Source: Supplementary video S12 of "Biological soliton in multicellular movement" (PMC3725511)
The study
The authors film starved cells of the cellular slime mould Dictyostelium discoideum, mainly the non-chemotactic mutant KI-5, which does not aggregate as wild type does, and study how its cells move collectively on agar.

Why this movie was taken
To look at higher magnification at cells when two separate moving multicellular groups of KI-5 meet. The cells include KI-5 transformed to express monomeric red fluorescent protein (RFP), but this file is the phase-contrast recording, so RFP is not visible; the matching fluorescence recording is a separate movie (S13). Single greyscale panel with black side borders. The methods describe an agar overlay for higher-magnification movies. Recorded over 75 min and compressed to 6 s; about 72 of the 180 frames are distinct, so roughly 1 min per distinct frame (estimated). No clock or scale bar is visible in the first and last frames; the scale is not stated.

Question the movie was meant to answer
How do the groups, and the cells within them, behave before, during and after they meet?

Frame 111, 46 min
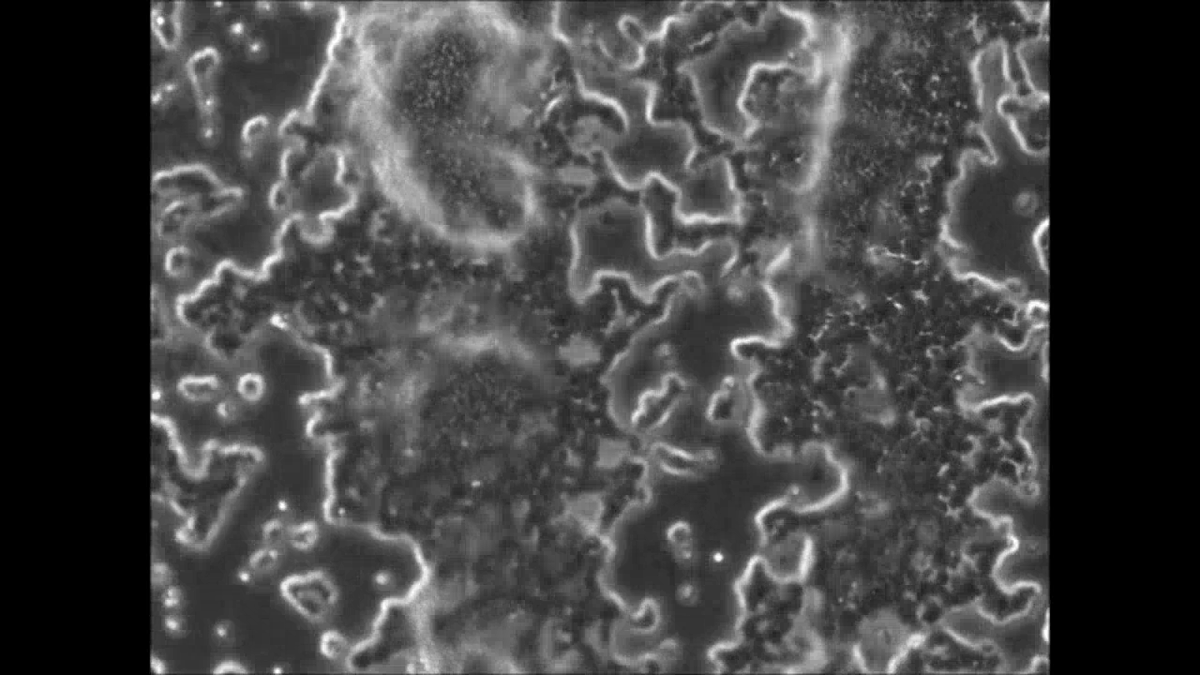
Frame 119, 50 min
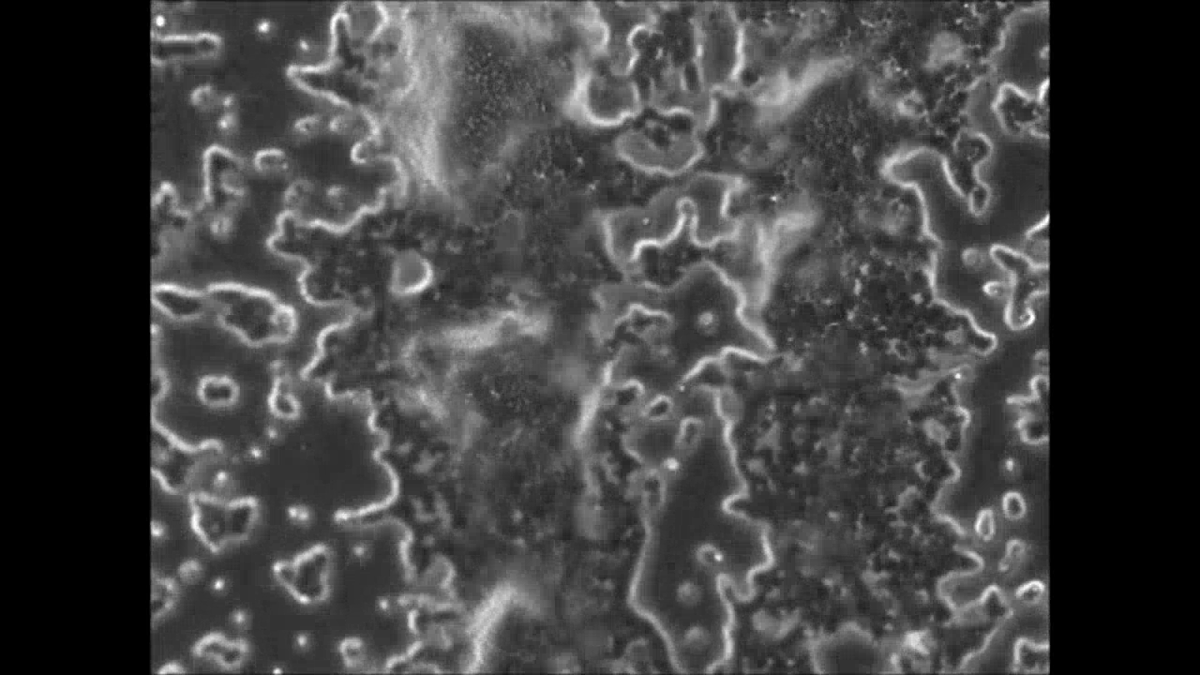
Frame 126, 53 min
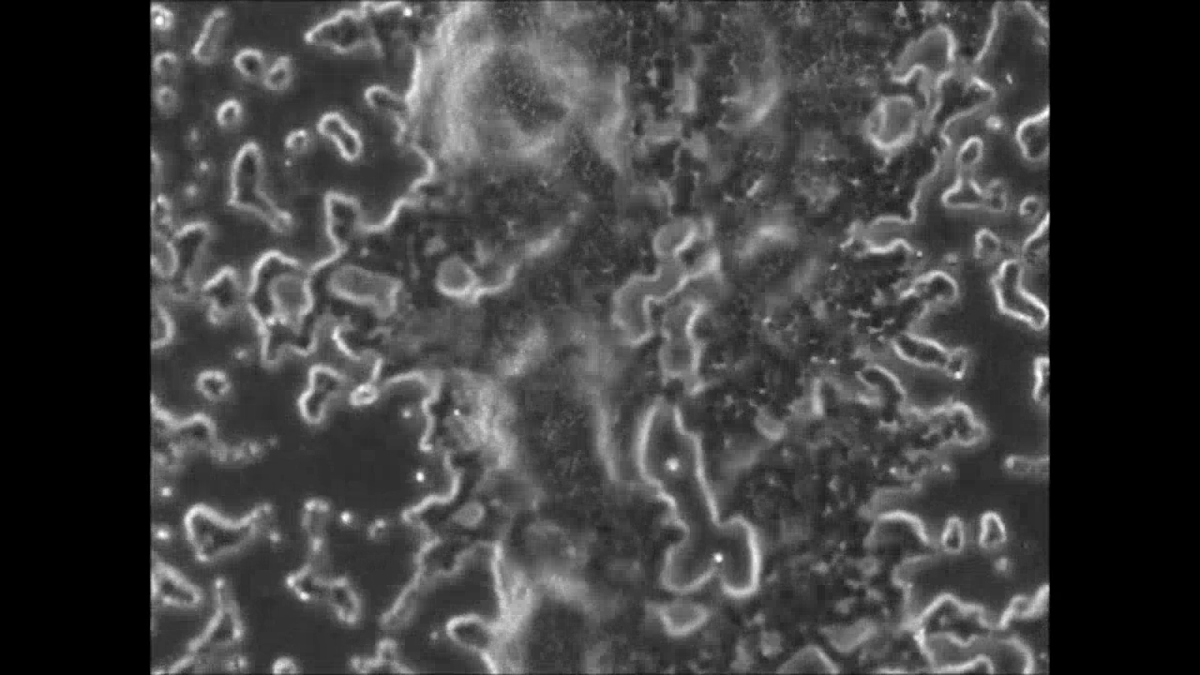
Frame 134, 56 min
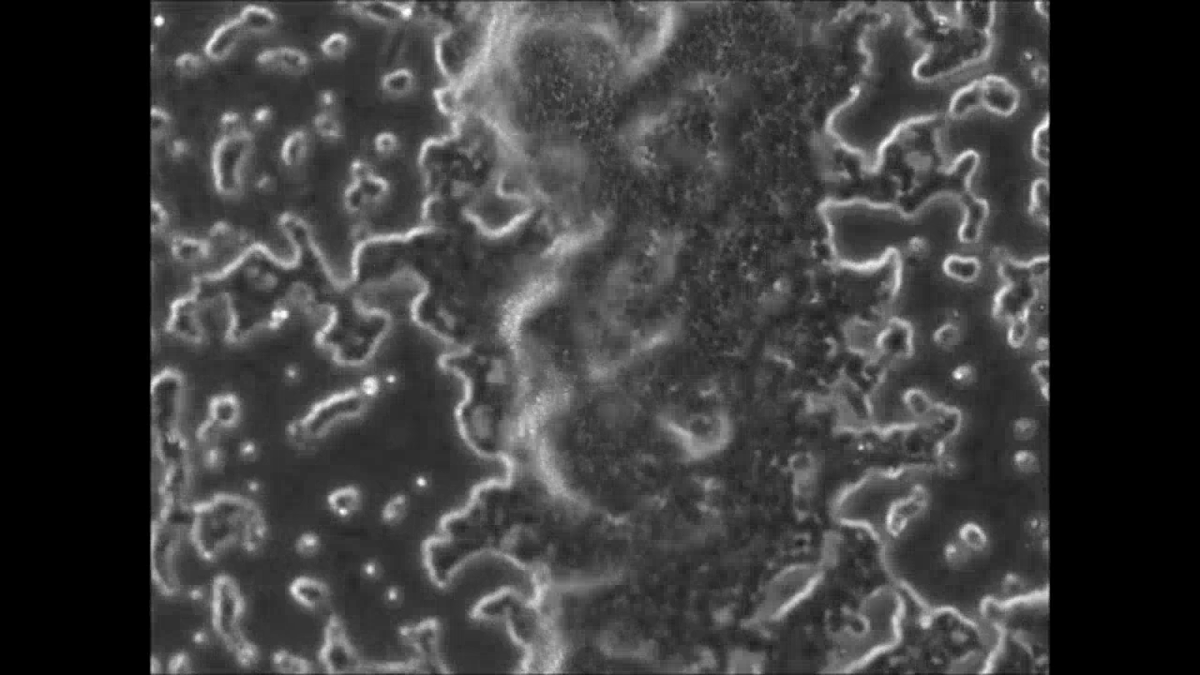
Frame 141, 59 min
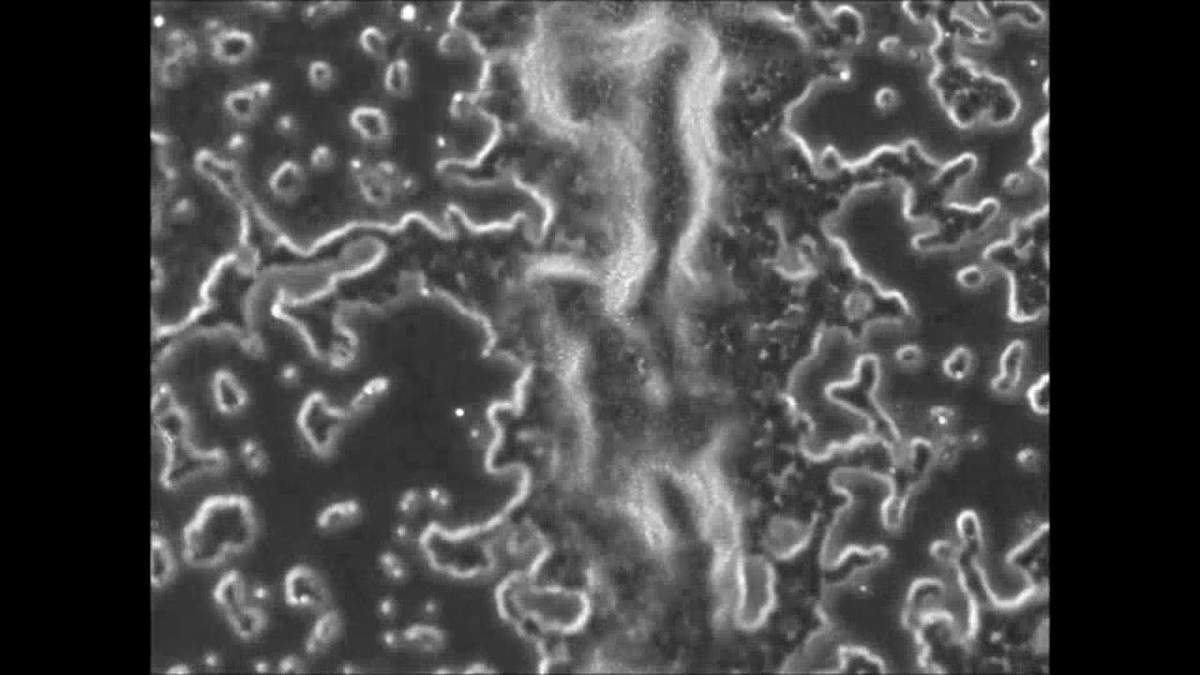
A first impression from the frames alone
A weak segment between two heaps seems to persist through the collision. Seen: before contact the left-hand band has a thin bridge between an upper and a lower heap (46-50 min). At about the same height the rear lags and leaves a long file (49-68 min), the pile is pinched or broken on one side (61-66 min), the dark centre is widest (65-68 min), and the left margin bulges into a pointed lobe (70-73 min). Inference: differences in thickness along a band may survive heaping and spreading as a structural memory. Thin segments may also lag because fewer cells push or follow there. The shared height could be coincidence, and later features may come from the right-hand band.

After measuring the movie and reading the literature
Thin segment closes before the two groups heap
In the one close-up collision filmed, a gap between two heaps of slime mould cells filled in as the groups met, and the later bulge at the same height was a trailing patch of cells joining the spreading pile, so a lasting memory of the gap is not supported, though one film cannot rule it out.

The main limit comes first: this is one collision at high magnification, with about five heap-scale features along the join, no direct thickness and no single-cell tracking. The profile tests are weak, so they fail to support memory rather than disprove it.

Before the bands meet, the left band has a thin bridge between two heaps, and the reader's later features do appear near that height. I confirmed each: bridge RFP 0.24-0.43 of the mean; file, pinch, dark centre and lobe within about y 200-315 of 675 px, apart from one pinch reading at y 168. Drift is excluded.

One continuously thin segment is not what the matching fluorescence movie shows. Relative RFP at that height rises from about a third of the mean to 1.06 at frame 131 and 1.37 at frame 141, at or above the mean in 6 of 6 frames 131-146, then falls to 0.5-0.7 from frame 151. Spot counts agree on the rise; raw intensity reaches only the mean. Texture at the gap's upper side moved about 32 px downward over frames 111-129, which suggests closing from above. Whose cells filled it is untested, because later windows include the right band. The left profile does not predict the pile or the separating mass (0 of 5 tests outside the shift null), while the measure gives 0.84-0.86 at independent frames before contact.

The lag idea fits 1 of 2 thin segments: the second, equally thin, left sparse cover, and rear cover is unrelated to RFP in 8 of 8 frames.

The lobe has a simpler origin. The file shortens to a patch on the pile's left side that is continuous with the lobe.

Evidence against me: the dip returns near the same height at frames 154-179, although spot counts do not show it; the summed and right profiles beat the null at contact (0.46, 0.40 against 0.33); glow is positive at frames 139 and 179; and in S4 beads match while the join closes (0.60 at frame 85), beyond lone-band decay. In S4 the match is gone at 9 of 9 later frames. S9, a lone band, loses a bridge in about 20 min without an obvious file, by eye.

The paper does not report any of this. Band turnover, which it and PMC7213982 describe, would make heap pattern short-lived; that link is inference. The reader's memory reading is not supported.

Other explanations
1. Structural memory. For: all features lie within about y 200-315; dip returns at y 272-314; sum profile above null at contact; S4 beads match while closing. Against: deficit is lost at 6 of 6 frames 131-146; 0 of 5 left-profile tests outside null; no match in S4 after closing. Probability 0.1.
2. Thin segments lag because fewer cells push or follow. For: 1 of 2 thin segments has a file. Against: the other has sparse cover behind it; 0 of 8 frames show a correlation. The wanted test, rear speed against thickness in many bands, cannot be run here. Probability 0.08.
3. A local anchor outside the bands (substrate or resident cell network) sets the height again. For: the dip's return. Against: no fixed object identified; not tested. Probability 0.1.
4. Inherited from the right-hand band. For: r = 0.40 at contact; the pinch is on the right flank. Against: r = 0.06, -0.14, -0.30 in the pile and -0.17 after. Low as a whole; possible for the pinch.
5. Artefact. Drift excluded, repeated frames removed, window width varied. Blur of RFP in the thick pile remains possible, chiefly for the second dip, where spot counts and window sums disagree.

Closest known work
Nearest: PMC3725511 (opened; source), same collision and cells; no along-band profile. PMC7213982 (passages opened; same kind of KI cells): bands appear to pass through each other keeping shape, travel faster than their cells, assemble in front and disassemble behind; cells follow in single files. Nothing in the passages on along-band thickness through a collision. PMC13710842 (passages opened): KI-cell spiral bands; nothing on this. PMC12130873 (passages opened): swarms shed clumps at the rear; there the swarms feed and follow gradients, and the clumps pinch off and develop, whereas this patch joins the pile. Left as new: only the description of one gap closing and one trailing patch becoming a lobe, which is not a finding in itself.

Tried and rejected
- Mask of the contiguous mass failed: dark heap interiors were classed as bare agar. Replaced by percentage cover behind the band.
- Two runs returned nothing and were rerun.
- Phase glow as thickness: r mostly negative in the pile but positive at frames 139 and 179. Halo marks slopes, not height, and that window jumps at frames 136-141, so fixed windows and wider windows carry the argument.
- S4: lone-band bead profiles fall from r = 0.95 at 1 min to about 0.5 at 5, 0.28 at 8 and 0.13-0.18 at 12 min. Pre-contact sum against join: 0.31-0.39 at frames 72-80 (the right band alone 0.49-0.53), 0.60 at 85, then 0.22, 0.24, -0.12, 0.02 at 90-105 and -0.40 to 0.07 at 110-150.
- Not run: tracking single RFP cells into the gap; rear speed against local thickness; right and left cells cannot be told apart by colour.

